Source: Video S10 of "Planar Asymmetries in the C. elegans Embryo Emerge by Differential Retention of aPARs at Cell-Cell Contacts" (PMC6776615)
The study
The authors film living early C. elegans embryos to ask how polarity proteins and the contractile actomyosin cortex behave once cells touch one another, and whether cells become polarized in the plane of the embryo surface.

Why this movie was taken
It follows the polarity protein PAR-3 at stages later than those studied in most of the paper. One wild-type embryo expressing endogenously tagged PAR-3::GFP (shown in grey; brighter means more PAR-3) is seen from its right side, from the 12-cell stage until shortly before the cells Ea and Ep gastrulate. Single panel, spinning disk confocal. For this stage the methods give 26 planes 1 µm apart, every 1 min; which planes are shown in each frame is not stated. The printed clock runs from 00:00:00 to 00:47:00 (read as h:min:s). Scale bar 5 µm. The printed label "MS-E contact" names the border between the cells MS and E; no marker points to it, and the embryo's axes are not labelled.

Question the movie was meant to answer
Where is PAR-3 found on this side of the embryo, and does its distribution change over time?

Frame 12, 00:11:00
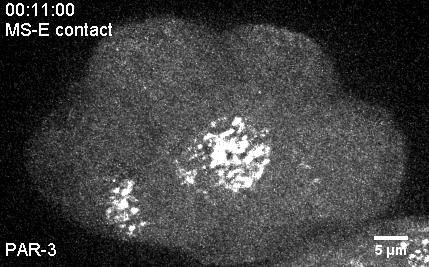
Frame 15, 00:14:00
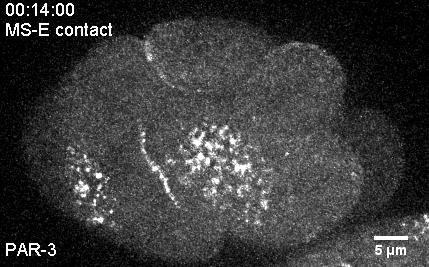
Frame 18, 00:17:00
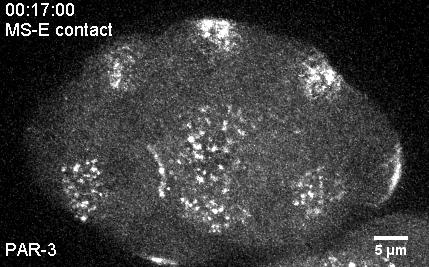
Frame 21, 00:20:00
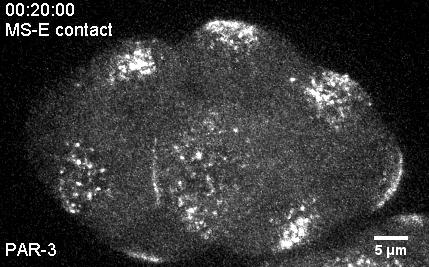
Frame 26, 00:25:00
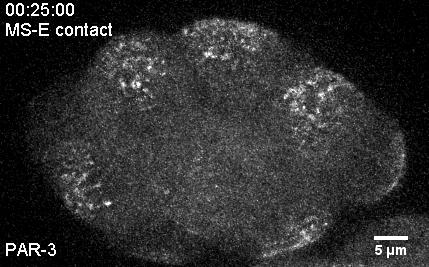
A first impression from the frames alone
The MS-E contact line of PAR-3 behaves as if it belongs to MS, not E. Seen: puncta gather on the E-facing side of the MS patch at 10-11 min, and a beaded line stands there by 12-14 min. At 21-22 min the line continues as an arc around the edge of the MS puncta, then disappears with MS's surface PAR-3 by 24-25 min, while E keeps its clusters. Inference: the line may be PAR-3 held on the MS side of the contact, released with the rest of MS's cortical pool near mitosis. Early embryonic contacts are thought to exclude PAR proteins, so a one-sided line would be a cell-specific exception. A border turning edge-on, then leaving the plane, is the main alternative.

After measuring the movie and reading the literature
PAR-3 border line fades as MS divides
In one worm embryo, a line of the polarity protein PAR-3 between the cells MS and E fades together with MS's own surface PAR-3 just before MS divides, while E keeps most of its PAR-3; other borders show that this timing cannot by itself say which cell holds the line.

Untested first: nothing here labels PAR-3 in one cell, marks chromosomes or shows deeper planes, so which membrane holds the line cannot be read directly. The MS-E border appears in one embryo only.

As the embryo passes the 12-cell stage, a thin PAR-3 line marks the border between the mesoderm founder MS and its sister, the gut founder E. The first reader noticed that it shared the fate of MS. The pixels agree, 1 of 1. The line peaks near frame 16 at 129, against about 20 for the upper range of chance traces, and is at chance by frames 24-25. MS's puncta follow within about a minute, to 5% of their earlier area at frame 25, when E still has 71%. E does dim too, more so for its brightest puncta, and the whole picture loses some grey, but MS's brightest puncta vanish entirely and an AB patch persists. Before fading, the line curves around MS's E-facing side, not all round. After the MS daughters form patches, a shorter line reappears at frames 34-38 where MSp should meet E, so the line skips about ten minutes.

Does this place the line on MS? Other borders disagree. For it: in movie 11 both lines between C and its AB neighbours disappear as C loses its puncta while the ABpl patch stays bright. Against a simple rule: the C-P3 line survives C's division. Strongest against: in two of two wild-type panels the ABpl-P2 line fades near P2's division while ABpl keeps its patch, and the paper's Fig 3 plots the same. The authors speculate that this PAR-3 comes from ABpl. If so, a line can vanish while its holder keeps its surface pool, and shared timing proves nothing about side. If not, it belongs to P2. The paper also says the ABpl-C line is lost when AB cells divide, so either neighbour's division may suffice.

I conclude that the loss is tied to MS's division (likely), that residence on MS is plausible but unproven, and that a two-sided or partner-dependent line is an equal rival. Tilting of the border during rounding may contribute.

The nearest paper is the source itself, which names and plots MS-E enrichment, says the boundary is maintained after MS divides, and reports cell-cycle loss at ABpl-C. What remains new is the MS-E gap, its match to the MS pool rather than E's, and the contrast with ABpl-P2. I found these in none of the passages, Figs 3, 7, 8, S5 or S7, nor in eight searches. Degrading PAR-3 in MS alone or E alone would decide.

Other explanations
(a) PAR-3 on both faces, or on either face and dependent on the partner: about 35%. For: the ABpl-P2 lines (2 of 2); the paper's report that ABpl-C is lost in ABxx divisions while C-AB lines are also lost at C's division; partial drop of C-P3. Against: nothing in the pixels.
(b) The border tilts or leaves the imaged plane as MS rounds: about 20%, perhaps contributing. For: the border moves and curves at f19-23; the line fades slightly before MS's patch; planes shown are not stated. Against: MS's surface PAR-3 is itself lost; C-P3 stays visible while C divides (1 border). Not excluded without volume data.
(c) PAR-3 on the E face only: about 7%. For: the ABpl-P2 case shows a line can be lost while one neighbour's patch persists; E also dims. Against: E keeps 71% of its puncta area when the line is gone.
(d) General dimming, bleaching or display scaling: about 3%. For: real fall in grey level. Against: E and AB puncta persist in the same frames, and a line returns at f34-38 in a still dimmer picture.

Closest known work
Nearest: PMC6776615 (source; opened). Same border and protein, enrichment plotted; cell-cycle loss and return reported for ABpl-C; one-sided source speculated for ABpl-P2. Left as new: the timing of MS-E loss against MS and E pools, the gap, and the comparison of which neighbour's division coincides with loss.
PMC12632793 (opened, passages): CDK-1-linked PAR oscillations in zygote and P blastomeres; notes PAR-3 varies with the cell cycle; different cells, no MS-E line in the passages read.
PMC11383301 (opened, passages): PAR-3 oligomers turn over rapidly in the zygote and asymmetry persists through mitosis; not about contacts.
PMC8245128 (abstract only): apical PAR-6/PKC-3 stay apical in mitosis in worm intestine; later tissue, other proteins.
PMC7132200 (abstract only): E-cadherin downregulated as fly epithelial cells round for mitosis; analogous, other animal and protein.
Searches 20, 21, 26, 27, 28, 32, 33, 34 returned no paper assigning the MS-E line to one cell.

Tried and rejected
Rim all round MS: not found. Puncta toward versus away from E: inconsistent, some frames mis-anchored. Converse test (does the MSp-E line go when E divides?): E's division and the line are too faint after f38 to decide. Robust null for movie 11: only 1-3 puncta-free windows per frame (means 13-17), so its null rests mainly on one control strip (13-31). Movie 8 right side ends before the line forms. Movie 9 mutants: viewed only, gsk-3 panel too noisy. General dimming as sole cause: rejected.

